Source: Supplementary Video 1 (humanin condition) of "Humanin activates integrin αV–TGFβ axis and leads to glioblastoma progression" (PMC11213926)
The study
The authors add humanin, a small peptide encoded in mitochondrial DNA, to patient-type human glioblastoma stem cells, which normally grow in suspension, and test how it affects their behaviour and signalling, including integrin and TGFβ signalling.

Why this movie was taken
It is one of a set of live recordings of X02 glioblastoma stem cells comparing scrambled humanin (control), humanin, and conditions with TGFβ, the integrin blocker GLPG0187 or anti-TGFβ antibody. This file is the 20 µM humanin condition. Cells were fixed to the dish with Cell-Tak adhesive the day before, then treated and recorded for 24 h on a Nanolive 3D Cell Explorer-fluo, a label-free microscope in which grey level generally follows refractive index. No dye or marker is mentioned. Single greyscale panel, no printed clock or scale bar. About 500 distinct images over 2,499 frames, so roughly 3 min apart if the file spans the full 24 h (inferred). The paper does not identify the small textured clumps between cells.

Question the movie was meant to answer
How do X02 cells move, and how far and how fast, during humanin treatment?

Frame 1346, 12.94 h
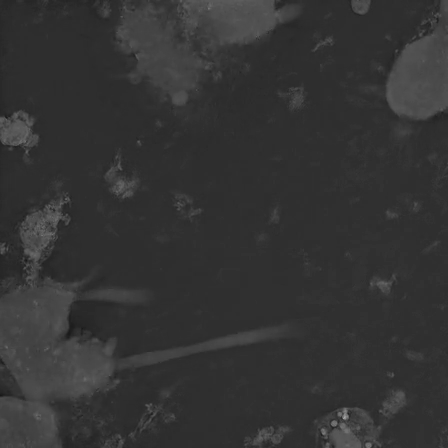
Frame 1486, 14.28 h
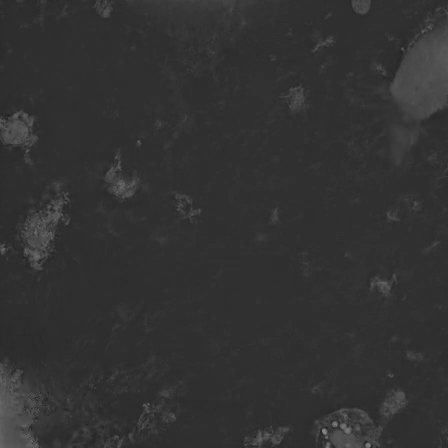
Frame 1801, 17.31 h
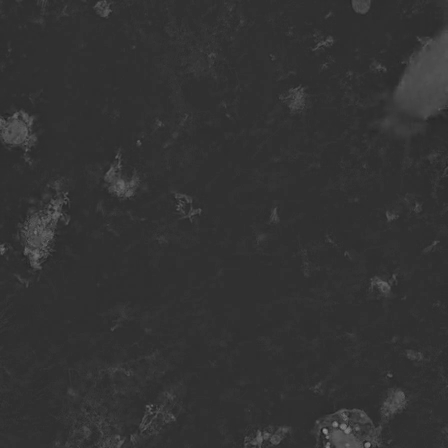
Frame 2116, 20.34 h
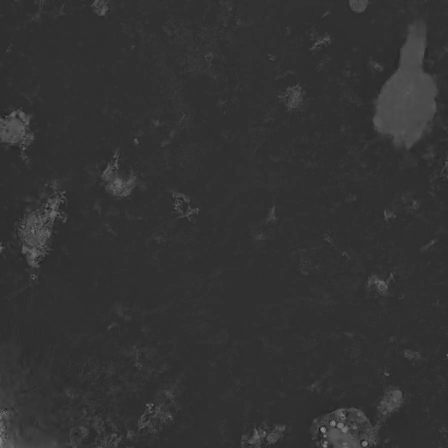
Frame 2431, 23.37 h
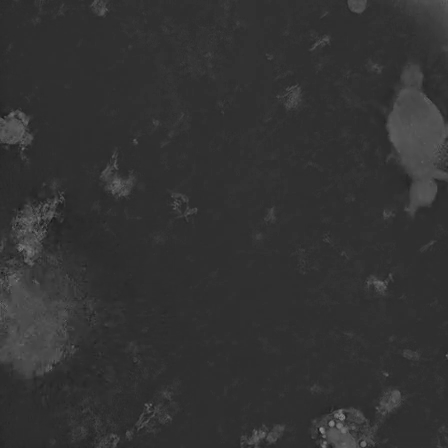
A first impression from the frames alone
Travelling cells leave textured footprints that persist, and one may keep coarsening after they have gone. Seen: once the groups leave, faint textured patches lie at both sites they occupied. In the lower patch the texture is streaked at 13.7-14.4 h, roughly along earlier process headings, then looks more granular and spread by 15-18 h while no cell body lies on it. Known: migrating cells can leave retraction fibres, migrasomes and matrix. Inference: the cells deposit or rework surface material, and streaks may bead or aggregate afterwards. Integrin and TGFβ signalling both bear on matrix, so this is relevant to the study. Exposed or torn Cell-Tak, settling debris, or focus and compression changes could look the same.

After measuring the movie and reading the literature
Upper "footprint" was there before the cells
Of two faint patches taken for tracks left by tumour cells, the upper one was on the dish before the cells came, the lower one cannot be settled from this video, and in neither did the texture keep coarsening.

The reader proposed that travelling X02 cells leave textured footprints and that the lower one coarsens afterwards. What would decide it, staining or raw refractive-index stacks, is not available, and my test of whether the texture came first was inconclusive at the lower site. It was clear at one of two sites.

At the upper site, a pale band is visible long before the clump-coated pair arrives. After drift correction its pattern matches itself in 4 of 4 windows after the crossing, r = 0.44-0.47 in the middle size band against at most 0.26 at other shifts, and within one pixel. Its brightness did not rise. The visible change is loss: clumps disappear as cells cross, and over all visited ground 6 of 18 bright spots vanished and none appeared, against 0 of 11 lost and one gained on unvisited ground. Whether cells carried the debris off was not tracked.

The lower site is unsettled. Only 2 of 5 early windows matched the later pattern above chance shifts, narrowly, but a window soon after departure hardly did better, so the test is weak. Textured area was 0.21-0.23 both before and after the last occupation, yet 0.13 in the blocky opening frames, and brightness above background rose from about 0.5-0.7 to 1.5-3.0 grey levels. At the loosest threshold visited ground also gained five faint spots, three in or near this patch. Some deposited or rearranged material is therefore possible. Field-wide, texture did not rise with occupancy: Spearman -0.14 over 522 tiles.

Streaks are real but brief: coherence 0.22-0.31 fell to about 0.1 near f1561 as the last cell withdrew, and a similar fall followed one earlier vacancy. The cause is untested. Sustained coarsening was not found: grain size was flat and never-visited ground rose in contrast too. A bump coincides with one video refresh, but two other refreshes gave little or no step, so coding is only a partial explanation.

In 3 of 4 other movies some thin lines or pieces remain on vacated ground, including the scrambled-humanin control, by eye only. No treatment effect can be claimed.

The paper uses the recordings for velocity and distance. Glioblastoma retraction fibres and migrasomes are already published with markers. I put pre-existing texture at about 85% for the upper patch and 50% for the lower. The claim of coarsening footprints is not supported.

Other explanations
Deposited or rearranged material (fibres, migrasomes, matrix) in the lower patch, about 30%: for, brightness rise, weak earlier match, 5 of 29 spots gained at threshold 4 on visited ground against 3 of 41 on unvisited, and short streaks; against, no gain in textured area after the last occupation, 0 spots gained at threshold 6. No marker, so the kinds cannot be separated.
Cell halo or focus as cause of the lower brightness and streak change, about 20%: for, the loss of alignment tracks departure of the last cell in 2 of 2 vacancies followed, and the lower mean is less raised at f2006-2101 when a cell is again near the corner; against, untested directly.
Video coding as source of apparent coarsening: for, 91-98% of quiet pixels unchanged between kept frames after about f300, and never-visited ground rose; against, a clear step at only 1 of 3 refreshes checked (f1746-1751, 1.86 to 2.00; f1996-2001, 1.67 to 1.77; f2246-2251, 1.84 to 1.85), and half the f1751 rise came just before it.
Settling debris, under 5%: 3 gained spots in visited and 0 in unvisited ground after f1626-1721 at threshold 4.

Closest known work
Nearest opened, passages: PMC10826056, retraction fibres and migrasomes in U87MG and LN229 glioblastoma cells, ITGA5- and TSPAN4-dependent, with fluorescent markers. Same tumour type; differs in cell line, treatment and proof of identity. PMC8257581: MDCK footprints with fibronectin and laminin, stained. PMC10431708: fibroblast β5-integrin membrane tracks lasting days. PMC2195451, search abstract only: phagokinetic tracks, a particle layer read for cell tracks. Left as new here: nothing shown; only an untested lower-patch change in humanin-treated stem cells.

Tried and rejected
First-frame comparison was not relied on: opening frames are blocky. ROI never1 was in fact visited at 0-3 h, so never2 served as unvisited ground. never3 was crossed at about f1176-1301. A script failed and was rerun. The spot masks omit ground under cells in the compared windows, so much of the lower-left is untested. Spots in one clump are not independent. Occupancy is a brightness threshold and can miss thin processes. No further calls were left for a quantitative test of the other movies or of the halo.

